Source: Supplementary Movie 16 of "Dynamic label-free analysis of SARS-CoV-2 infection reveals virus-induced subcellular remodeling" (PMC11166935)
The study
The authors film living human U2OS cells expressing the ACE2 receptor by label-free holotomographic microscopy, which maps refractive index, and use machine learning to outline cells and organelles and measure them over time during SARS-CoV-2 infection.

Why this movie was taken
It is one of four representative movies of cells infected with the Omicron BA.1 variant; companion movies show uninfected, Wuhan-strain-infected or Syncytin-1-expressing cells. Right panel: refractive index alone (grey, brighter is higher). Left panel: the same field with computed masks overlaid: nuclei cyan, nucleoli magenta, mitochondria red, lipid droplets green; white lines are taken to be the cell outlines. The colours are software predictions, not fluorescent stains. Each frame is a maximum projection from 2 µm below to 6 µm above focus. Frames are about 12 min apart; the printed clock runs from 00h00 to 25h00. Imaging began about 2-3 h after virus was added (the paper gives both times). Scale bar 20 µm.

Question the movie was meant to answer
How do the cells and their nuclei, nucleoli, mitochondria and lipid droplets behave over time after exposure to Omicron BA.1?

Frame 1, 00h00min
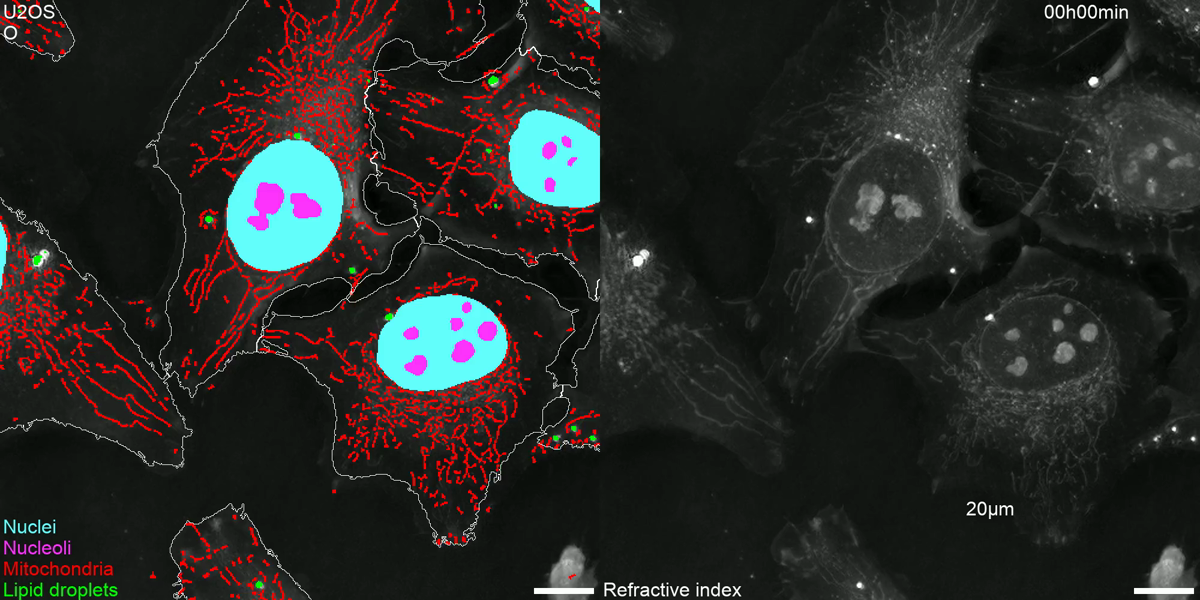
These are ACE2-bearing osteosarcoma cells, flat and adherent, probably 2-3 hours into exposure to Omicron BA.1. The virus's spike protein binds ACE2, and the viral membrane then fuses with the cell's, at the surface or, as other work suggests Omicron favours, inside endosomes. Viral RNA is translated and copied in the cytoplasm on remodelled ER membranes. Spike that later reaches the cell surface can fuse neighbours into a multinucleate syncytium, so existing cell contacts matter.

Refractive index follows local dry mass, so protein- and RNA-rich nucleoli, mitochondria and lipid droplets stand out without dyes. Nucleoli build ribosomes, mitochondria supply ATP and lipid droplets store neutral fat; the experiment asks how infection alters each. Distances in these notes follow the printed bar, which makes these nuclei about 40 µm wide, roughly twice their width in the companion movies, so true distances are probably about half.

For now the cells look largely undisturbed. The fully visible cells each have one smooth oval nucleus, and outlines separate them from neighbours they touch only at narrow bridges and short borders. Their nucleoli are compact, a few lobed bodies in the upper cell and about six smaller ones in the lower. Mitochondria form threads, crowded on one side of the nucleus and fanning outward, probably along microtubules. Lipid droplets are few. Individual virions are not resolved, so early infection could be under way in any of these cells.

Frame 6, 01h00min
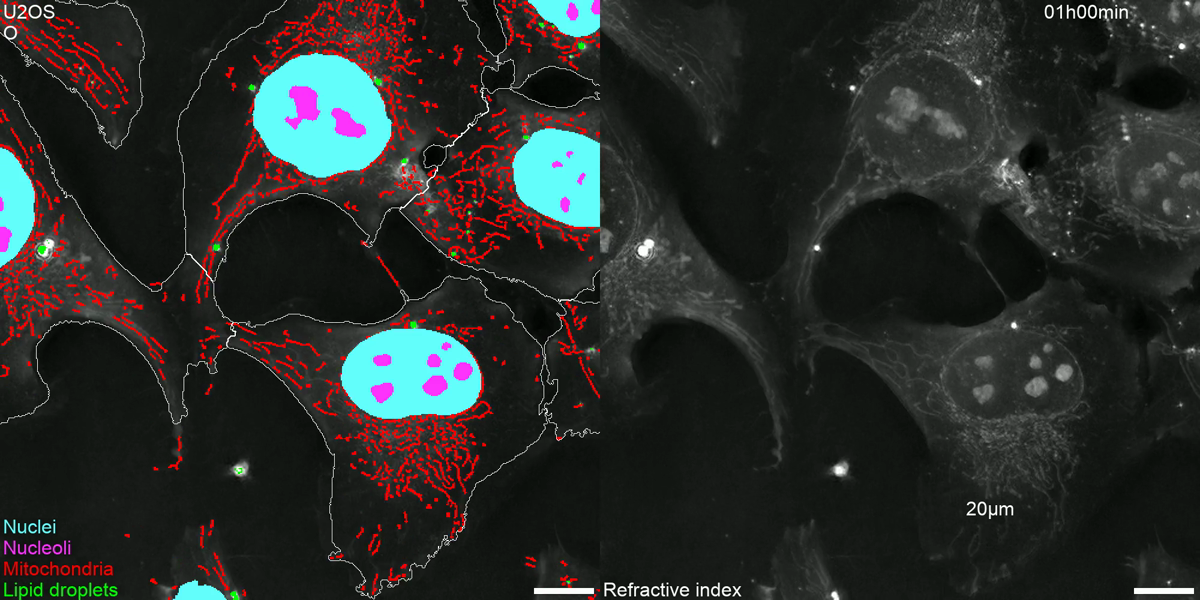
The cells are crawling and remodelling their contacts, with no sign yet of virus-driven fusion. The upper cell's body and nucleus move away from the lower cell, so the narrow gap between them becomes a wide opening. A thin strand still spans part of it, probably a retraction fibre held by residual adhesion; its mitochondrial label is doubtful. The left cell draws its broad lower end into a curved, narrow tail, as adherent cells do when actomyosin contracts between remaining adhesions.

Where the upper cell meets its right-hand neighbour, dense, folded material appears by 24 minutes, lengthens along the contact, then bunches up. This looks like actin-driven membrane ruffling, perhaps from contact or fluid uptake, and needs no infection to explain it. The border persists and each nucleus stays separate.

The neighbour's long mitochondria give way to shorter, more crowded pieces, which could be fission or rearrangement as it changes shape. Nucleoli remain compact and lipid droplets few.

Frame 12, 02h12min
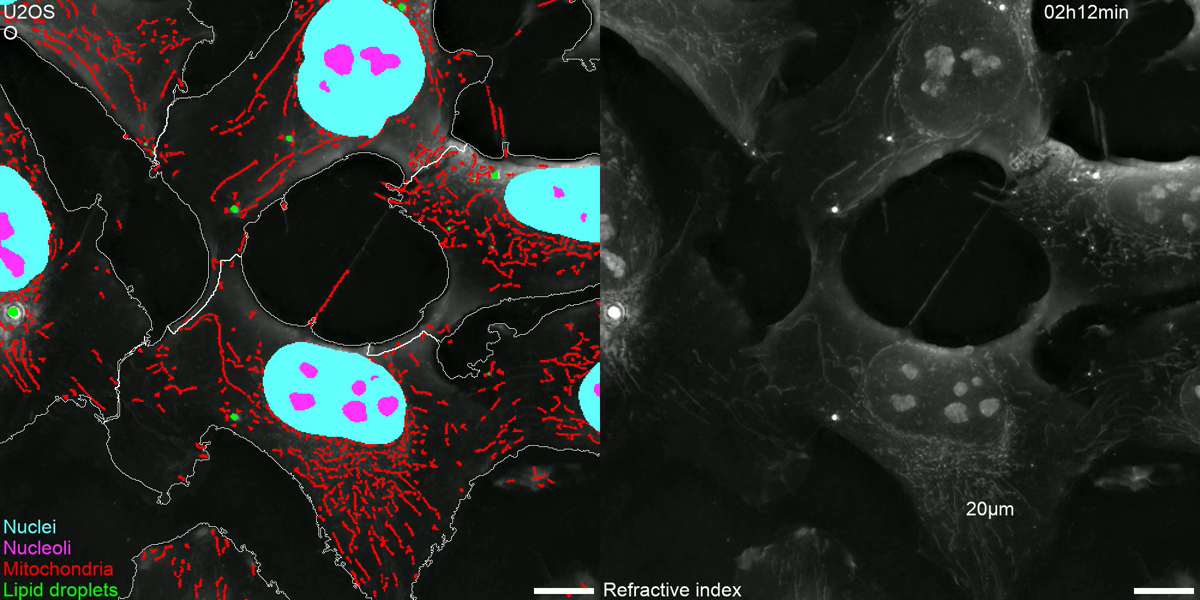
The cells are still migrating and exchanging contacts, and nothing yet requires viral fusion. The left cell pulls back, thins its tail to a thread and by 1h36 leaves a piece of it on the substrate. It then reverses, probably through actin-driven protrusion, spreading a broad, thin sheet that reaches the lower cell by 2h12. The upper cell similarly spreads to meet its upper-left neighbour, and long mitochondria extend into the spreading region.

The folds between the upper cell and its right neighbour subside, supporting transient ruffling. That contact narrows as a gap opens into the central space, while the neighbour's upper margin becomes denser and taut, suggesting contractile tension. The strand from the lower cell now leads to this neighbour; a retraction fibre is likely, but a tunnelling nanotube is possible.

The neighbour's mitochondria include longer threads again at 2h00, which argues against lasting fragmentation. Nucleoli remain compact, although an upper-cell lobe becomes more distinct, perhaps through rotation. Lipid droplets stay sparse.

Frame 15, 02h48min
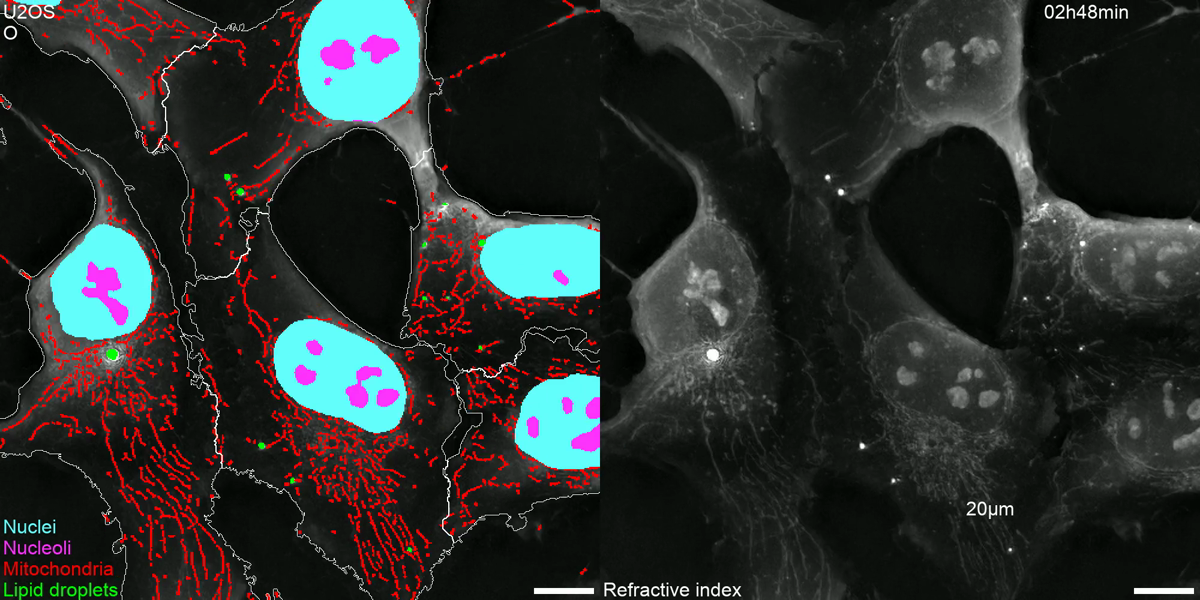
The left cell is now migrating toward the lower cell, with the polarity typical of a mesenchymal crawler. Its nucleus travels roughly 35 µm in 36 minutes, while its rear narrows into a dense tail, probably by actomyosin contraction. Mitochondria extend ahead of the nucleus in long, nearly parallel threads, though the farthest may belong to a cell below that pushes a protrusion up to them by 2h36 and has no drawn border at 2h48. Many threads converge near the large perinuclear droplet, perhaps because the microtubule-organising centre lies there.

The right neighbour moves away from the upper cell, stretching their contact into a dense neck that probably bears tension and giving the central opening a more triangular shape. The strand across it fades by 2h24 and is gone by 2h36, favouring a retraction fibre over a lasting nanotube. Meanwhile a lower-right cell crawls in and builds long borders with its neighbours.

Contacts have grown, but nuclei and borders remain separate, so fusion is still not evident. The nucleoli that seem to join in the left and lower cells do so mainly in the mask; refractive index still shows distinct lobes.

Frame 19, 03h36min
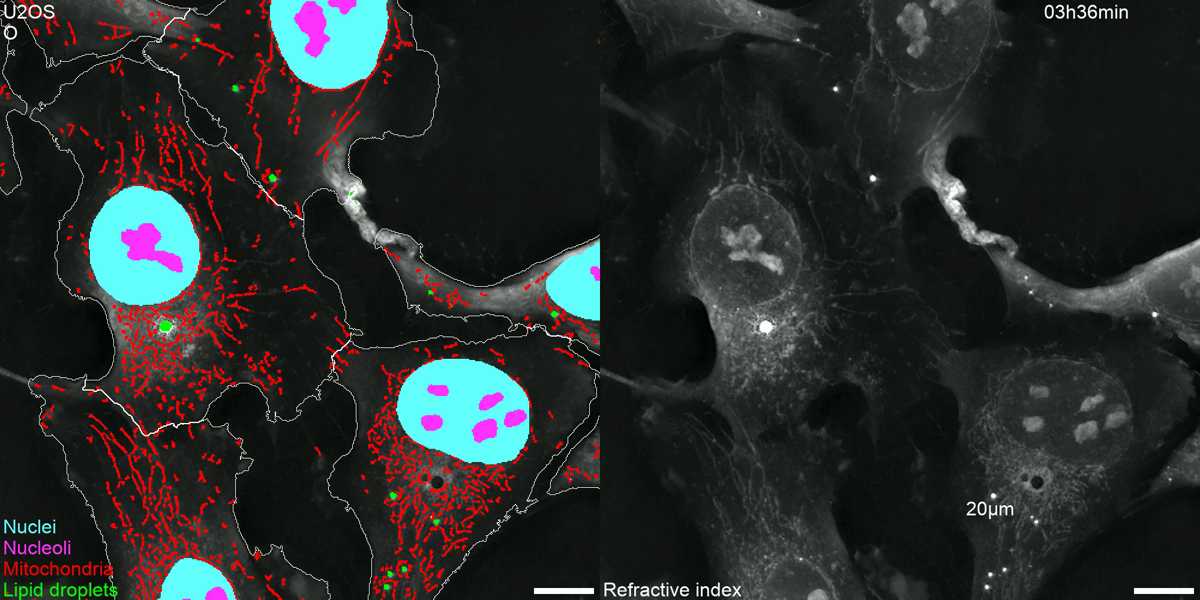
The cells keep exchanging neighbours by crawling, and none has fused. The left cell reverses: after 3h00 its upper tail broadens into a sheet, its nucleus moves back up, and by 3h36 it has spread flat along a long border with the upper cell. Some of the long parallel mitochondria ahead of it lie in a cell below, now separately outlined, whose nucleus is entering view.

The right neighbour pulls away. Folds gather on its neck by 3h24, which by 3h36 has become a dense, crumpled cord, probably slack membrane and cortex left as a trailing attachment retracts. The upper cell meanwhile spreads a thin sheet into the space above the cord. The lower-right cell also detaches, while the lower cell shifts the opposite way from the left cell.

By 3h24 the lower cell has a small dark vacuole beside its nucleus, which enlarges by 3h36. Low refractive index suggests fluid, perhaps from merging macropinosomes or swelling endosomes; infection is possible but unproven. Nucleoli stay compact.

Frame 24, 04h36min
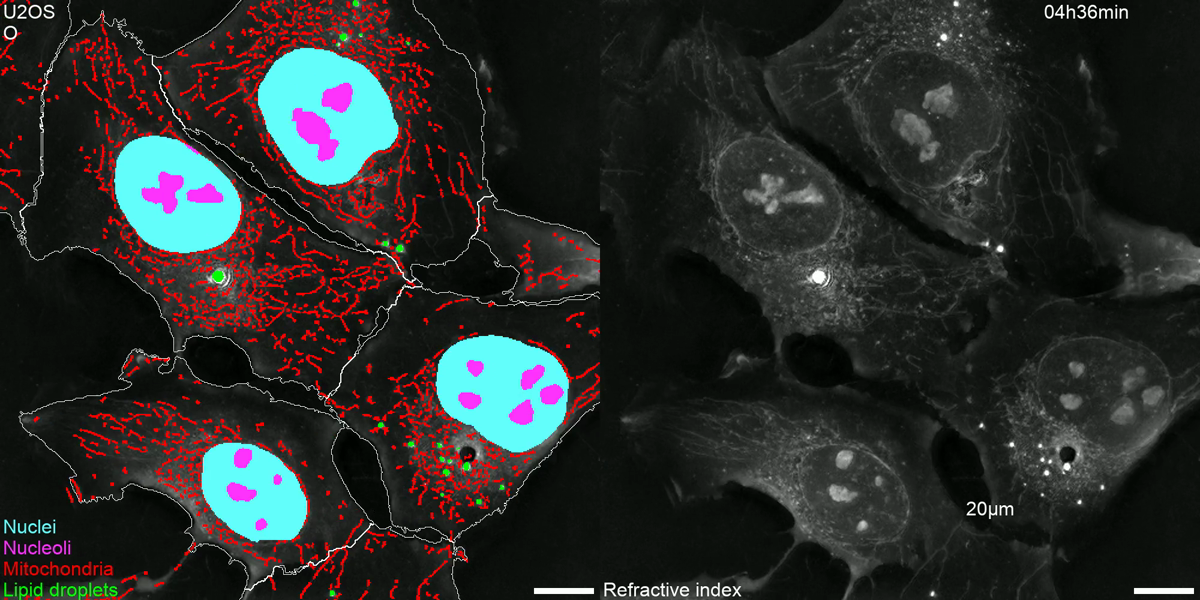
The cells are pulling apart and re-spreading, still without fusion. The upper cell takes back the crumpled cord: by 3h48 most of it has shortened into that cell, and by 4h12 only a coiled patch remains inside its outline. This patch is probably folded membrane and cortex being smoothed out or internalised. As the cell's nucleus moves down beside it, the nuclear edge becomes dented from 4h24, perhaps by local pressure.

The left cell elongates along its border with the upper cell and fills its advancing side with mitochondria, while a cleft opens between the two. Its lower contact also breaks up, leaving a widening hole beside the bottom cell, whose single nucleus and separate nucleoli are now visible.

In the lower cell the vacuole widens by about a third up to 4h12 and then holds its size, so it is probably still taking in fluid or merging with smaller vesicles at first. More lipid droplets cluster around it. Relocation of existing droplets explains some of this; new fat storage, infection-related or not, is possible. The left cell's nucleolar split is mainly in the mask, where adjoining lobes separate.

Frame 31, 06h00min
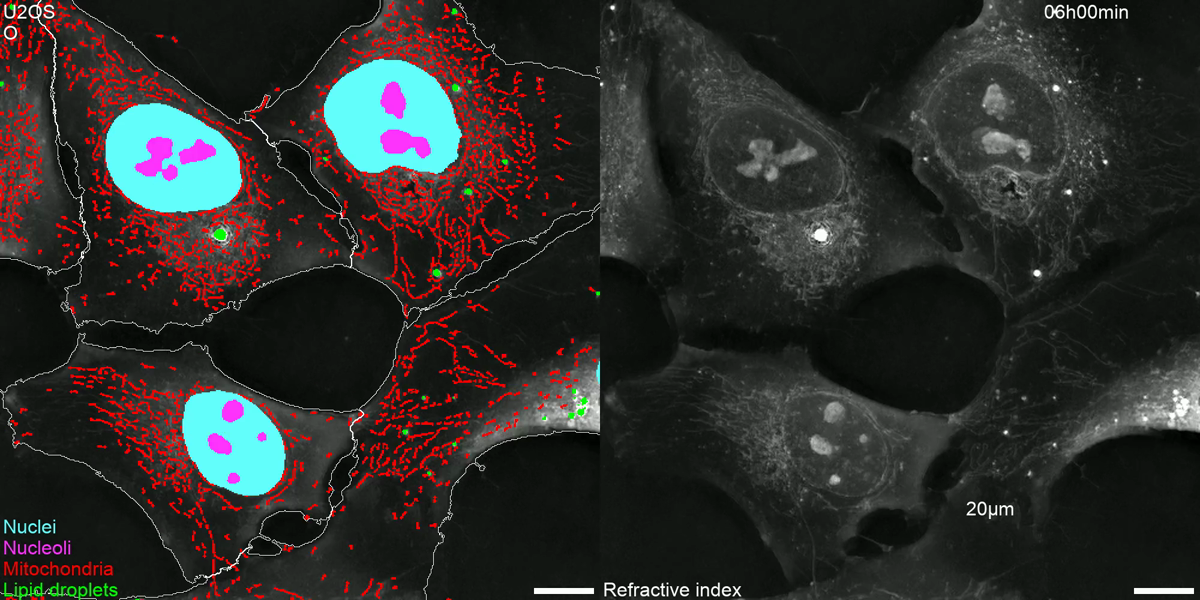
The cells are still crawling and rearranging contacts, without evident fusion. The left cell withdraws its advancing end: by 5h00 its mitochondrial fan has pulled back into a crowded perinuclear cluster, and by 5h36 a large opening separates it from its former neighbours below. At that time no outline divides it from the upper cell, but a border returns by 5h48 and clefts are visible by 6h00, so the gap in the outline was probably a segmentation lapse at a tight contact.

The bottom cell draws in and becomes denser around 5h12, then flattens again, consistent with a reversible contraction. The lower cell moves away, trailing a thin sheet with long mitochondria, while its body becomes dense and crowds its lipid droplets. Greater thickness probably explains this.

The upper cell's coiled patch persists, and the nucleus is again dented beside it. By 6h00 the patch holds small dark spaces, perhaps fluid trapped in internalised membrane. Infection is not needed to explain these changes, and nucleoli stay compact.

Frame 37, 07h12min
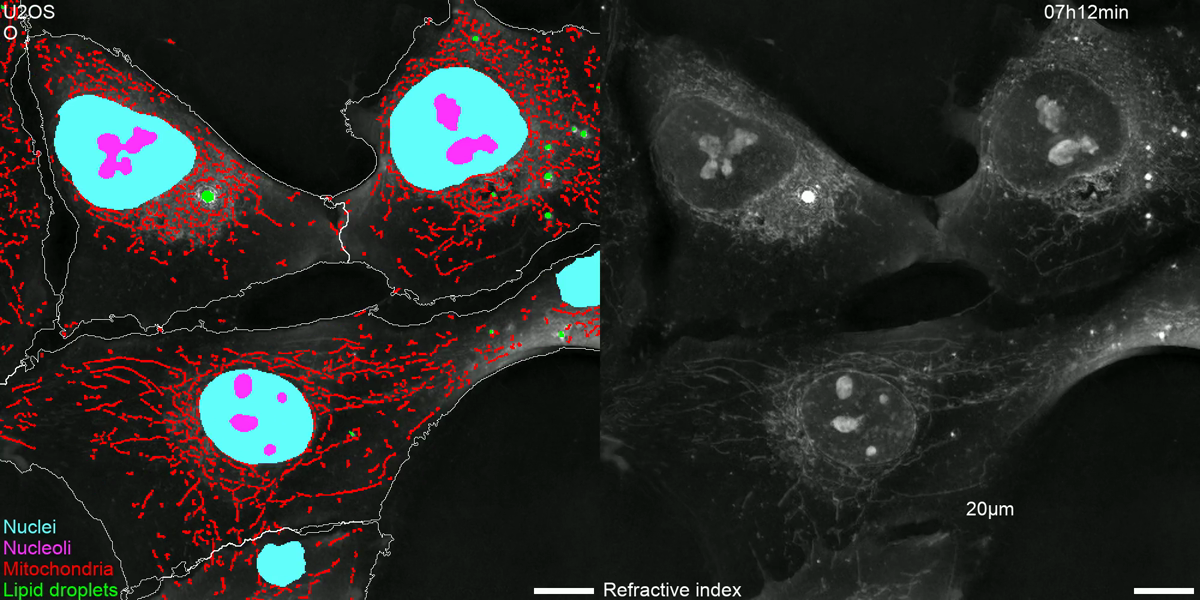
The bottom cell and the lower cell may have fused, the first plausible virus-driven fusion here. At 6h12 small gaps still lie between the bottom cell and the sheet trailed by the lower cell. Through 6h24 and 6h36 these close, and from 6h48 no border separates them. Long mitochondria now run from around the bottom nucleus into the bridge toward the lower cell, whose nucleus re-enters view at 7h12 within the same outline. Spike on one cell binding ACE2 on the other could open such a connection, but tightly overlapping sheets could also hide a border, which was still drawn at 6h36. Nuclei gathering together would strengthen the case.

The bottom cell flattens and spreads into the central opening, drawing its mitochondria into long threads.

The left and upper cells close their cleft by 6h36, then pull apart, their nuclei separating from about 75 to 110 µm. Their contact shrinks to a dense neck, probably under tension, with its border intact. The upper cell's coiled patch persists, and nucleoli stay compact.

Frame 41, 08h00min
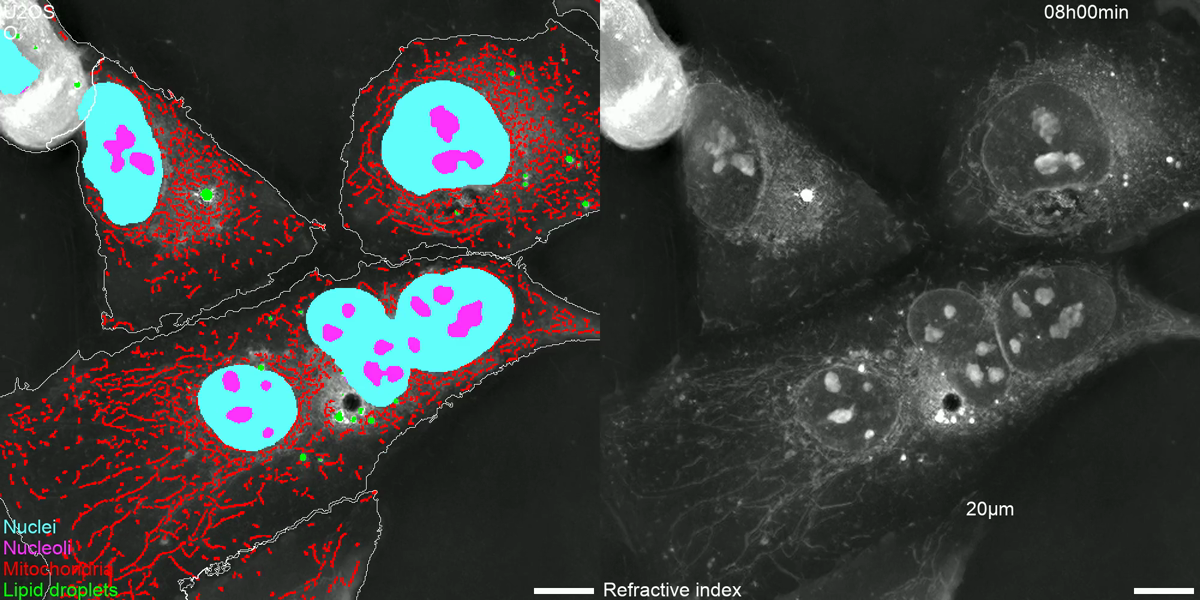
The case for fusion strengthens: the lower cell's contents stream toward the bottom cell, and nuclei gather in one shared outline, as in spike-induced syncytia. Its vacuole and droplet cluster travel about 75 µm between 7h24 and 8h00, slowing as they near the almost stationary bottom nucleus, while the rear tapers. Dynein could be hauling the nuclei along microtubules, but contraction and forward movement of the cell body would contribute.

Three nuclei now lie in this outline: the bottom one, the lower cell's, which bends into two lobes inside one envelope, and a larger one pressed against it. The lower cell began with one nucleus, so another fusion probably occurred out of view. A border drawn between nuclei at 7h48 is gone at 8h00. The thin dense line remaining there probably marks abutting nuclear envelopes, though a residual membrane is possible.

The left and upper cells' neck shrinks and breaks, and the left nucleus narrows. By 7h48 a dense, rounded cell touches the left cell. At 8h00 it elongates and carries a bright band, probably condensed chromosomes, so it has most likely entered mitosis. Nucleoli elsewhere stay compact.

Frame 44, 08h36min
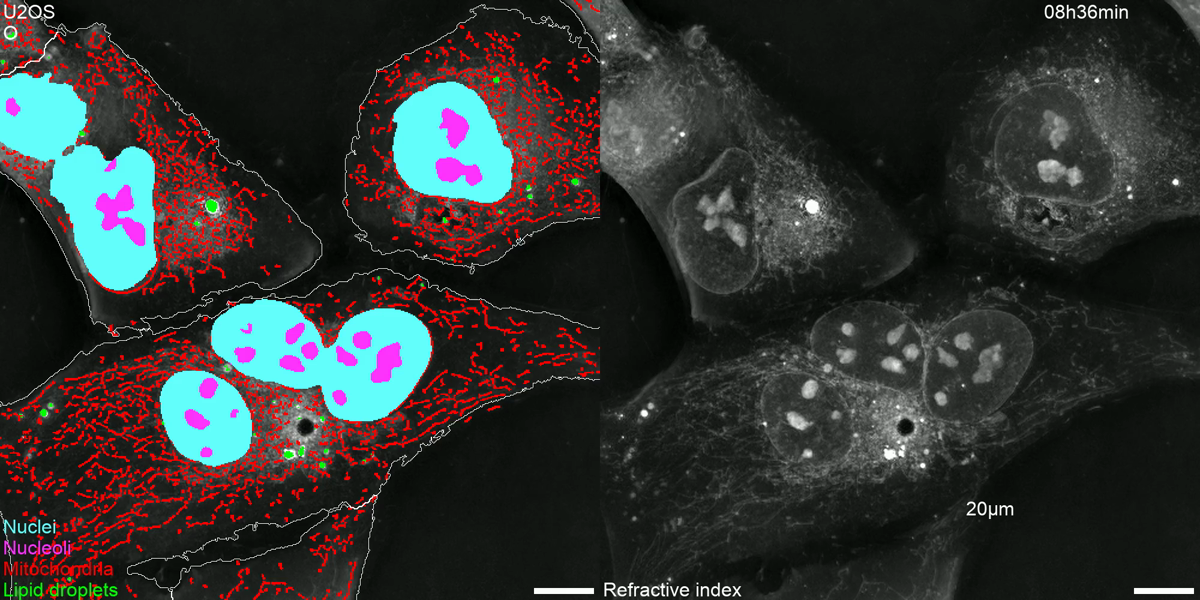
The dense, rounded cell finishes dividing. By 8h12 a cleft separates two rounded bodies, probably its daughters, and the one beside the left cell flattens and re-spreads against it by 8h36, as daughters do when they re-attach after mitosis. No border is drawn between this daughter and the left cell from 8h12, but the daughter's granular body and the left cell's nucleus and mitochondria stay apart, so overlap is likelier than fusion. The left nucleus shifts about 17 µm away from the contact and its near end flattens, probably pushed by the spreading daughter.

The lower syncytium keeps gathering its nuclei around the vacuole and droplets, where microtubules probably converge. Its large right nucleus moves about 30 µm inward while its tapered rear widens again. The bent nucleus rounds into one smooth oval, leaving three plainly separate nuclei. The dense line travels with the touching nuclei, favouring abutting envelopes over leftover plasma membrane. Nucleoli stay compact.

